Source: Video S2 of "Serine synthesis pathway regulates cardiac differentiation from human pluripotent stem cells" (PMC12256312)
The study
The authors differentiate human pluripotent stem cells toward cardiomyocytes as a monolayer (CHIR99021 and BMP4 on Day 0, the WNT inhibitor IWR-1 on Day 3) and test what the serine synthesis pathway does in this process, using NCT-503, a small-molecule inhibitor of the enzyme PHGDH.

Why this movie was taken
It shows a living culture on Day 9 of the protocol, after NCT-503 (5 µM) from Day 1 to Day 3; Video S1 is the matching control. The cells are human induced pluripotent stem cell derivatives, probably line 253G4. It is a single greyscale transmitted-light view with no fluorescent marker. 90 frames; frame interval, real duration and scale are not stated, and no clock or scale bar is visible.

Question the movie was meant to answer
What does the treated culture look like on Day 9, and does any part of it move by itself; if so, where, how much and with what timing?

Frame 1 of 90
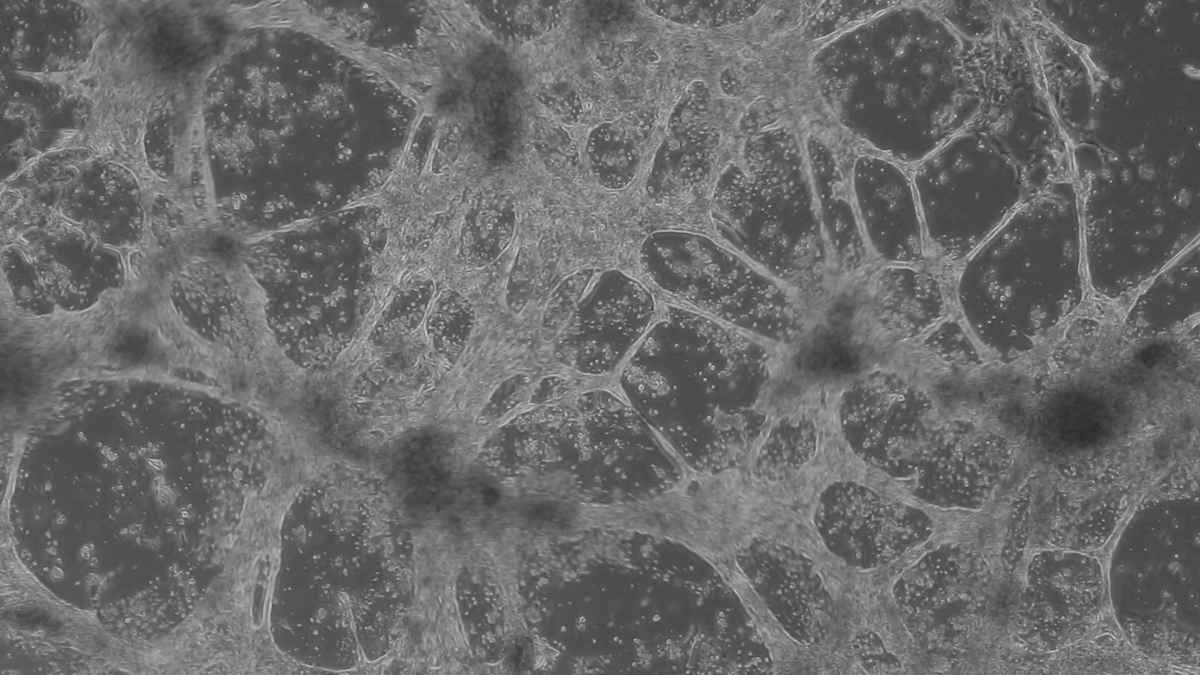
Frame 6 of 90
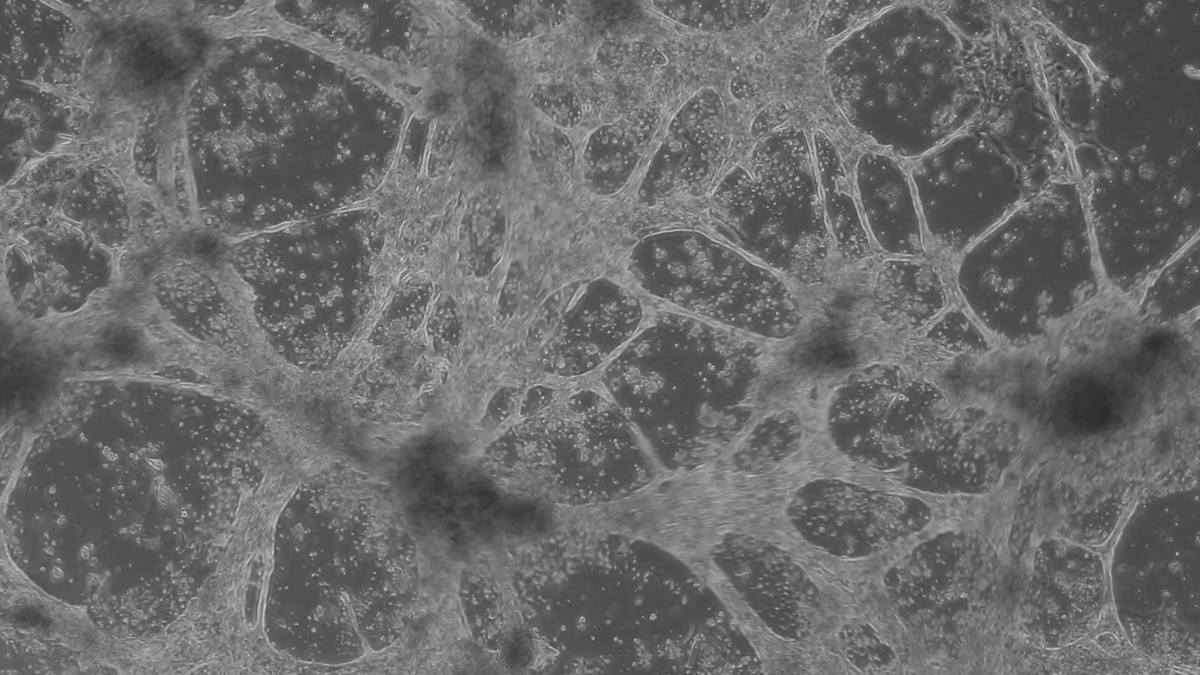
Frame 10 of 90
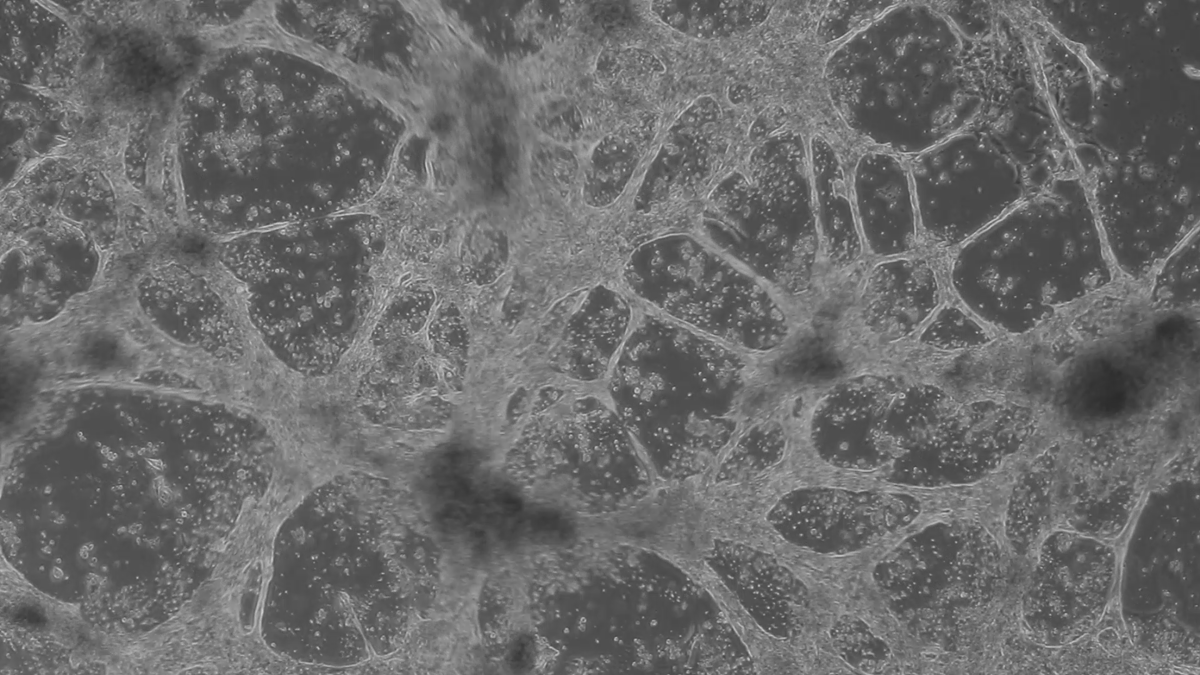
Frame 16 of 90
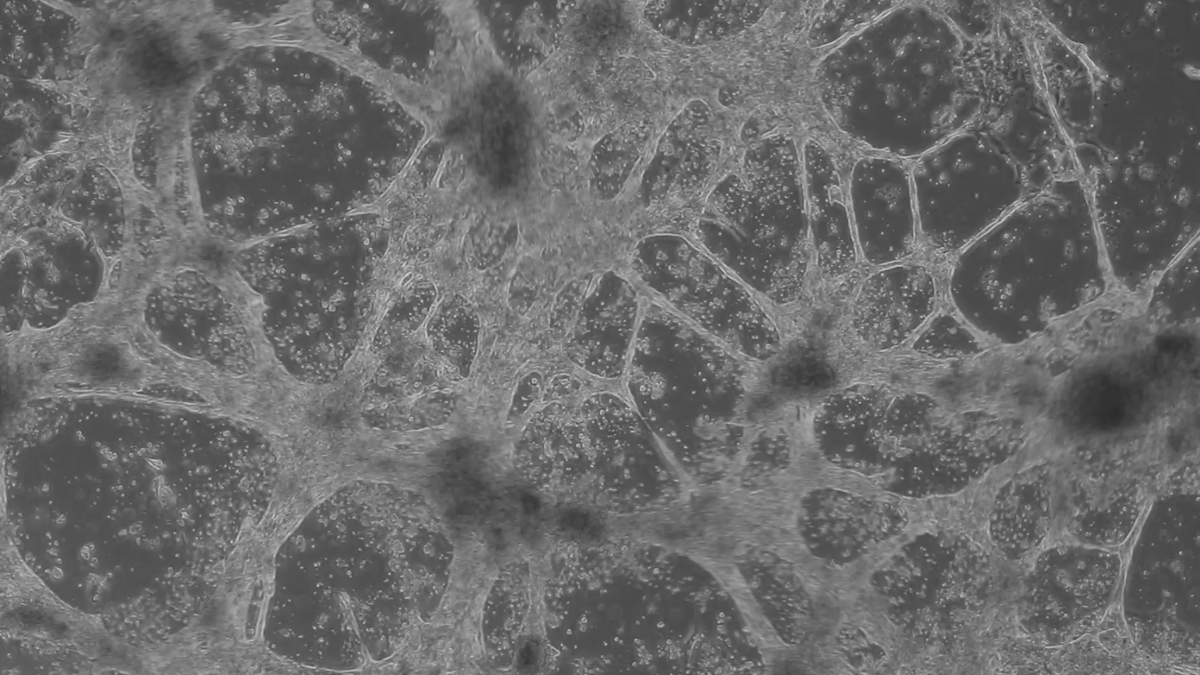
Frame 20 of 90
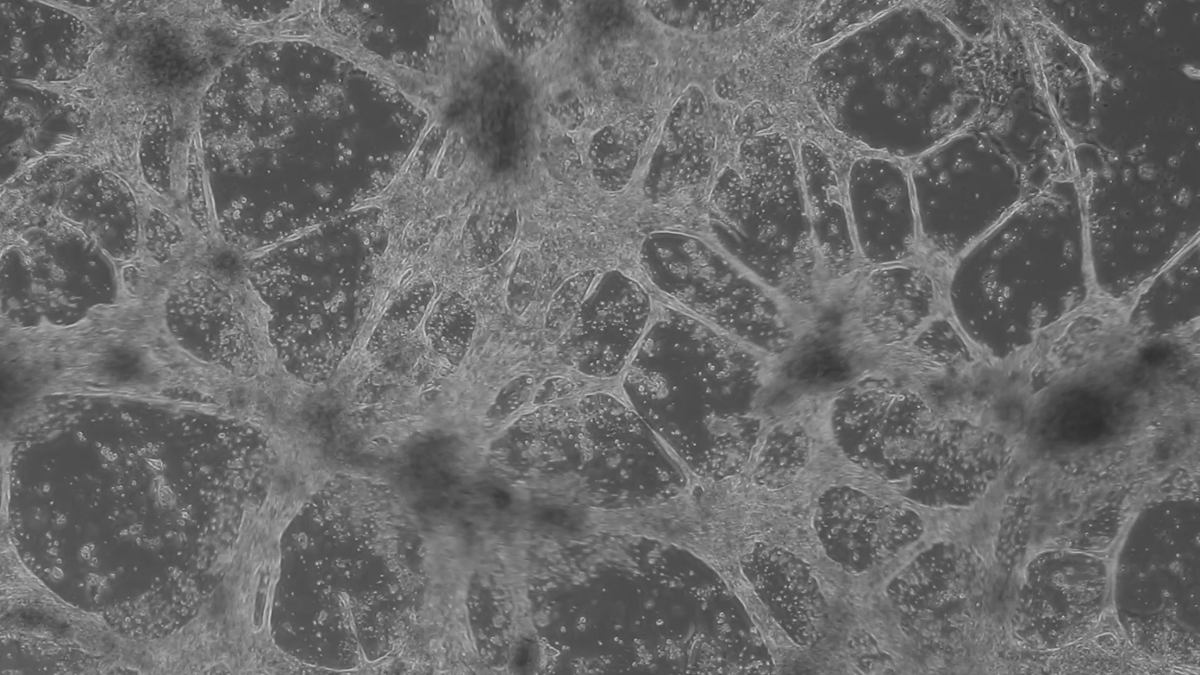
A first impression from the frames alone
The two ends shorten almost together, so the long delay could be a full cycle or nearly zero. Seen: far-side closing (about frames 20 to 22, 41 to 43, 62 to 64, 84 to 86) coincides with shortening of the opposite-side bridge, while the lower mound and junction shorten roughly half a cycle later. Inference: in a perfectly periodic movie a lag of about one period cannot be told from a lag near zero. The summary reads one wave arriving a full beat late; two end sites activated nearly together, perhaps from tissue outside the field, would give similar end timing. The graded mound, junction, band steps favour a travelling wave in the middle but do not settle the last step to the far side.

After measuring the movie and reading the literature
Heart-cell sheet: far end likely one beat late
Both ends of this beating heart-cell network shorten almost together, but in the one treated movie the shortening shifts gradually across the tissue by slightly more than one beat, so the far end is more likely answering the previous beat than being triggered at the same moment.

The first reader noticed that the two ends of this beating network shorten almost together, the middle about half a cycle off, and asked whether the far side is activated with the opposite side or a whole beat later. No pause, paced beat or electrical signal exists in the file, so a decisive test cannot be run.

The timing is real. The culture beats every 21 frames. On all four beats the left junction and the bridge between the right-hand mounds are shortest within 1.5 frames of each other; the band between them is about half a cycle away.

End points cannot tell zero from one cycle, so I measured shortening along the tissue between them. On the main route the phase advances from junction through band to bridge by 22-24 frames, alike in both halves of the movie. Area change gives a full-cycle lag on five of five overlapping routes. Length change along the route gives it in 13 of 15 fits, but advances cleanly on only two of five routes; the others run backward locally by 6-13 frames, which I take for passive stretch without having shown it. Phase still rises to the right in the far-side tissue up to about x1100, opposite to what a source beyond the right edge should give. Simulated zero-lag ends gave at least ten frames of reversal. Matched beat timing mildly favours a one-beat delay, on three pairs.

The dense pattern therefore favours, at about 0.68, the far side answering the preceding beat. Shortening almost vanishes at the thick lower mound, there is a quick three-frame step before the bridge, and a separate far-side pacemaker locked to the band could mimic the result. What is seen is strain; conduction is inferred, and contraction order need not match electrical order in such sheets (PMC7511828).

Area change also winds once round a cluster of pits near the origin, as a rotating wave would, but the strand that would close the loop barely shortens. Rotation is not established.

The other movie, probably the control, shows a graded spread over about two thirds of its 31-frame cycle, so slow travel is not clearly due to the inhibitor.

The paper reports only that cells beat on Day 9, plus Day 30 rates and velocities; the supplement adds nothing on beating. Travelling and circulating waves in human stem-cell heart tissue are known. What remains is a modest new example from one movie.

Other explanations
1. Ends activated nearly together by tissue outside the field, zero lag (about 0.1). For: end timing on 4 of 4 beats; axial reversals on 3 of 5 routes. Against: areal lag near a full cycle on 5 of 5 routes; right-hand gradient points the wrong way.
2. Separate far-side pacemaker locked to the band (about 0.12). For: steep step, and simulation mimics the result. Against: the step is only about 3 frames and the gradient continues beyond it. Not excluded.
3. Phase wave among coupled oscillators without conduction (about 0.1). One steady movie cannot exclude it.
4. Rotation round the pit cluster near x400,y280. For: areal winding +1 on loops of radius 40-75 half-resolution px; strand foot (19-20) precedes the junction. Against: no winding loops at radius 30; closing strand shows almost no periodic length change (amplitude 0.009, r2 0.20); areal strain there falls to 0.005 and dominant-axis phases are unordered. Not shown; compatible with the full-cycle reading.
5. Passive stretch or tracking artefact producing the whole gradient. Passive stretch is real locally, but passive simulations give phase jumps and nulls, not a full-cycle lag.

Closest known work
Nearest: PMC7511828 (passages read): phase-contrast motion vectors with electrode arrays in hiPSC-CM sheets. Same: label-free contraction timing, unidirectional excitation. Differs: spontaneous contraction began at several sites and did not follow electrical order; passive stretch suspected; no full-beat delay in the passages read. It is also a warning against reading excitation from motion.
PMC5715012 (passages read): motion imaging of hiPSC cardiac tissue sheets, unidirectional waves, drug-induced spiral re-entry. Differs: engineered 3D sheets.
PMC7070090 (passages read): spontaneous re-entrant waves in hiPSC-CM rings, calcium imaging. Differs: engineered ring.
PMC5940117 (passages read): net-shaped hiPSC-CM cultures; same morphology, no spatial phase in passages read.
PMC7031392: abstract only.
Left as new: a mechanical lag of about one full beat across one field of an undirected Day 9 network, in one movie.

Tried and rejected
- 'Monotonic everywhere': rejected. True for axial strain on 2 of 5 routes at 120 px only.
- Re-entry from winding number: not supported by strand lengths or dominant axis.
- First jitter comparison used unequal beats; repeated with matched beats, where the advantage is smaller. One segment within the same wave also varies by 0.5-0.8 frame on the last beat.
- Divergence without tissue mask unreliable in holes, replaced.
- First principal-strain run failed, repeated.
- Below the mound, axial strain is unordered (phase 11.9 at amplitude 0.036) although areal strain is ordered.
- No scale or frame interval, so no speed.

